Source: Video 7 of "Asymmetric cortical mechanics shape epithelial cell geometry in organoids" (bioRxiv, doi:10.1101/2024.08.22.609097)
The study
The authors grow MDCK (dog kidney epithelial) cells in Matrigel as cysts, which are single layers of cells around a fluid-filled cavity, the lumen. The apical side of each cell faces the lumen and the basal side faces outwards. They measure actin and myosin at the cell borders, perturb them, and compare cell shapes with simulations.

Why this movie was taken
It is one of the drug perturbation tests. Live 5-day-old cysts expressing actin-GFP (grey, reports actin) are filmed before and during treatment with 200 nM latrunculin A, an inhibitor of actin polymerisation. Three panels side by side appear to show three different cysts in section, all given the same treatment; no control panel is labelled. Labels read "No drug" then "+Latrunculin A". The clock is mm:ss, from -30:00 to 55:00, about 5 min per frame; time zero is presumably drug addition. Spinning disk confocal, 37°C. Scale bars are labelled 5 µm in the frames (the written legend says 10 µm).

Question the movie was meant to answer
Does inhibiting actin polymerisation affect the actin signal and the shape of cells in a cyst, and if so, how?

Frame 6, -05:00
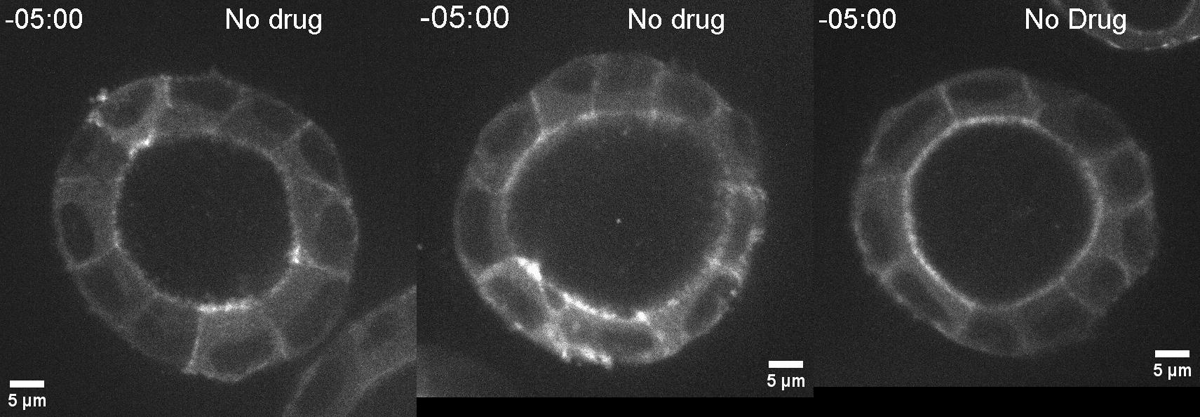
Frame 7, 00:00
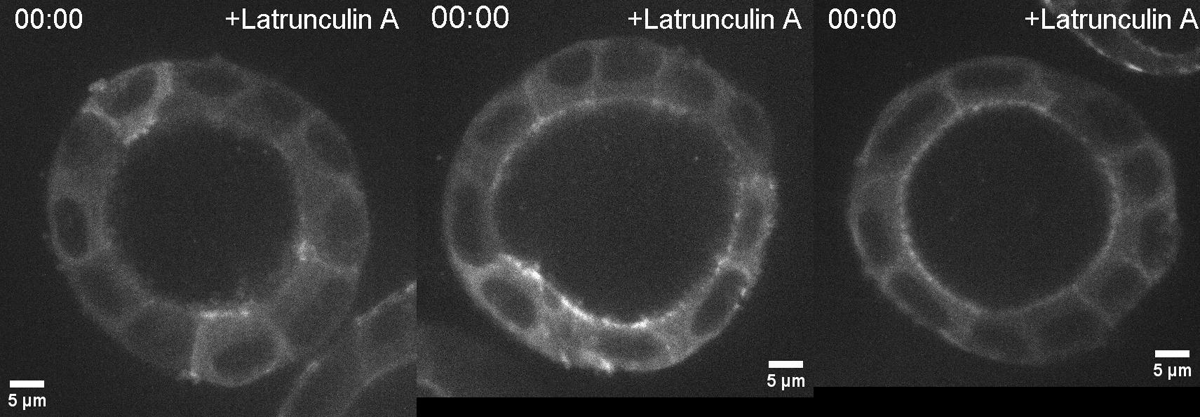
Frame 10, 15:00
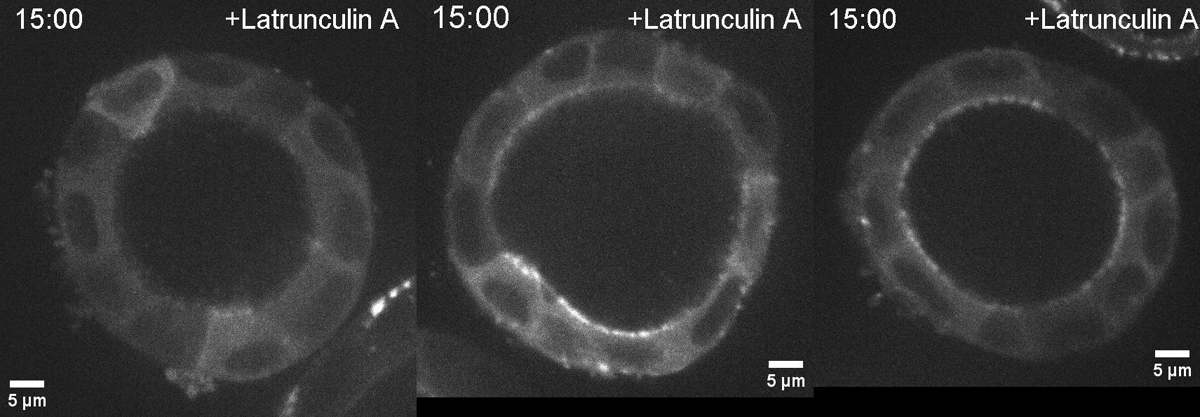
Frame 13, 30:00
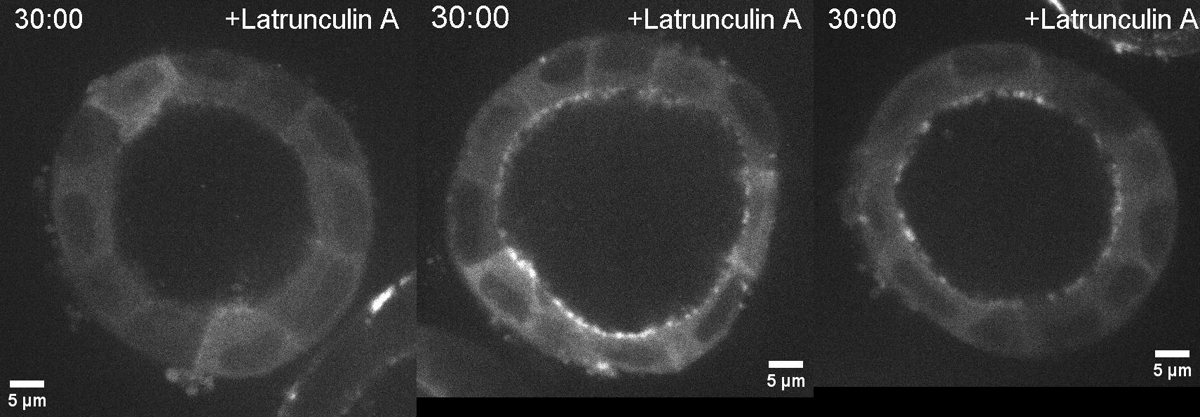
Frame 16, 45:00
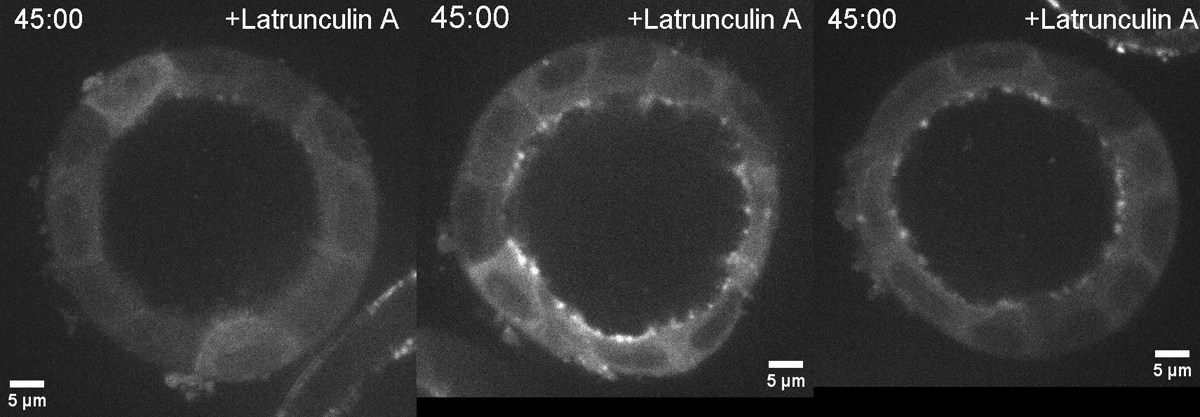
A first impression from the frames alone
Lumen widening comes in two phases separated by a plateau. Seen: lumens in section widen between -05:00 and 05:00, hold for roughly 25 to 30 min, then widen again in the left cyst from about 35:00 and more weakly and later in the right. The second phase occurs while apical actin is reduced to foci or nearly lost. Inference: the first phase could be a rapid elastic or osmotic response, or loss of a fast-turnover cortex; the second could be creep after a slower actin pool or junctional network fails, or renewed fluid secretion. The left wall thins as it widens, which favours real stretch over a focus change in the second phase. The first jump is less secure.

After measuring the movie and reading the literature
Drugged cysts inflate, pause, then inflate again
In all three kidney-cell balls filmed while actin assembly was blocked, the fluid cavity widened within about five minutes, and in two of the three it then paused for about half an hour and widened again; the first step coincides with a change of bathing medium, so it may not be the drug alone.

What cannot be tested comes first: no vehicle movie, no z-stacks and no pressure data exist here, so the cause of either widening is untested.

A cyst is a pressurised ball: fluid pushes out, cells and gel hold it in. The first reader saw two widenings with a pause. Traced lumen area is flat before drug, 17-24% larger in the first drug frame and 31-41% larger at 5 min in 3 of 3 cysts. In 2 of 3 it then stays nearly level and grows again from about 33-38 min, at 23% (left) and 11% (right) of baseline per 10 min. The middle cyst instead loses some area and turns spiky. A cruder area measure confirms the pause in the right cyst but shows slow creep in the left, so the clean pause is secure in one cyst and likely in another.

Movie 8 repeats the course, but it is the right cyst at another focal plane: a focus control, not a replicate.

Wall geometry helps. Refocusing a sphere adds equal area to lumen and outline; stretch at constant tissue volume adds about 0.6 as much to the outline. The second phase gives 0.63 in the left cyst. The right gives 0.62 in one plane but 0.93 in the other, so some focus drift may add to it. From first drug frame to plateau the ratio is 0.54-0.58 in three panels, although Movie 8 gives -0.18 on a small change. Across the drug join it is 1.55-2.04, and wall section swells 7-9% before partly relaxing. Neither focus nor stretch does that; transient tissue swelling would, and the medium was replaced at that moment. At washout no such swelling is seen, which counts against a plain exchange effect. The first step is thus a mixture.

Apical actin falls at once in left and right, but in the left it is almost gone by 20 min, before the second rise. After washout the lumen still widens for 20-25 min. Visible apical actin therefore does not time the second widening. Delayed failure of another element and continued fluid entry both remain open. Blebbistatin left lumen occupancy unchanged in the paper.

The paper reports flattening, outward apical bending and lumen pressure, plotted only before and after. The nearest study found little lumen change 18 min after a latrunculin cocktail; another shows that a weakened cortex permits greater inflation. New here is only the time course, from three cysts. It is a lead; vehicle exchange with z-stacks would decide it.

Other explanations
1. Medium exchange / osmotic step in the first jump. For: medium is replaced at the join; synchronous in 3 of 3; transient 7-9% rise in wall section. Against: actin falls at the same time; at washout, another exchange, wall section does not rise (1.01 to 0.96), though a gap of about 10 min may hide a transient. Contributes materially 45%; sole cause 15%.

2. Refocusing. For: area difference between the two planes of the right cyst falls from ~40 to ~5 square micrometres at the join, then returns to 11-25, so axial position or shape did change; right Movie 7 second phase ratio 0.93. Against: focus cannot give 1.55-2.04 or 0.54-0.63; both planes widen in both phases. Contributes to first jump 50%, sole cause 7%; sole cause of second phase: left 3%, right 12%.

3. Edge bias after loss of the bright apical line: tens of square micrometres at most (estimate) against 145-271 gained; would thin the wall section, not thicken it. Sole cause 3%.

4. Continued or renewed fluid entry drives phase 2. Compatible with constant tissue volume; untested. 35%.

5. Delayed failure or creep of a second load-bearing element. Compatible; untested. Apical actin at 55 min is ordered middle 26, right 17, left 6 and second-phase rate none, 11, 23, but that is three cysts. 30%.

6. One process that accelerates, with no true pause, in the left cyst: flood-fill creep from 1.24 to 1.50 supports it; contour slope (1.4 +/- 1.4) and dBIC speak against. 25% for the left, 5% for the right.

7. Middle cyst lumen fall: outline and lumen fall together with ratio 1.16, so a focus drift fits as well as leakage; its apical face also turns spiky. Undecided.

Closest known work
Nearest: PMC8460836 (opened). MDCK spheroids, 1 uM latrunculin A with ML-7, Y-27632 and nocodazole, compared at -2 and +18 min, n=11 vs 8 DMSO. Same cell line and drug, live imaging; lumen volume rose little (paired p=0.041, not different from DMSO) and spheroid volume did not change. Differs: drug cocktail, small spheroids, endpoint only, drug added as concentrate rather than by full medium replacement. Its near-null at 18 min counts against a general drug-driven first step.
PMC10997591 (opened): electrically inflated MDCK cysts plateau, and blebbistatin or Y-27632 raises inflation rate and maximum; viscoelastic shell with constant cell volume. Same mechanics; other driver, no latrunculin course in the passages read.
PMC6773445 (opened): zebrafish otic vesicle, cytochalasin D raises secretion rate and deforms the vesicle, but a video legend says growth is inhibited at 20 hpf; other tissue.
PMC12238380 (opened): MDCK cyst pressure, inflation, osmotic shock and lumen fusion; no latrunculin match.
Left as new: only the time course (pause and second widening, 2 of 3 cysts) and the transient wall swelling at the join. Searches 21-23, 28-31 and 38 returned no title or opening describing these.

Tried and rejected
Simple half-height tracing failed on uneven cysts. Flood-fill leaked in Movie 8 and failed on the middle cyst; its left-cyst creep is reported as evidence against a clean pause. One outer-contour outlier (right, 15:00, wall 1.24) was left out of the ratios. Uniform rescaling rejected. Movie 9 rejected as a medium-exchange control. Movie 8 rejected as independent: at 05:00 its best match is the right panel (0.88, vs 0.62 left, 0.69 middle), with the same foci, blebs and neighbour. Shell volumes from one section not used, as they assume an equatorial plane.

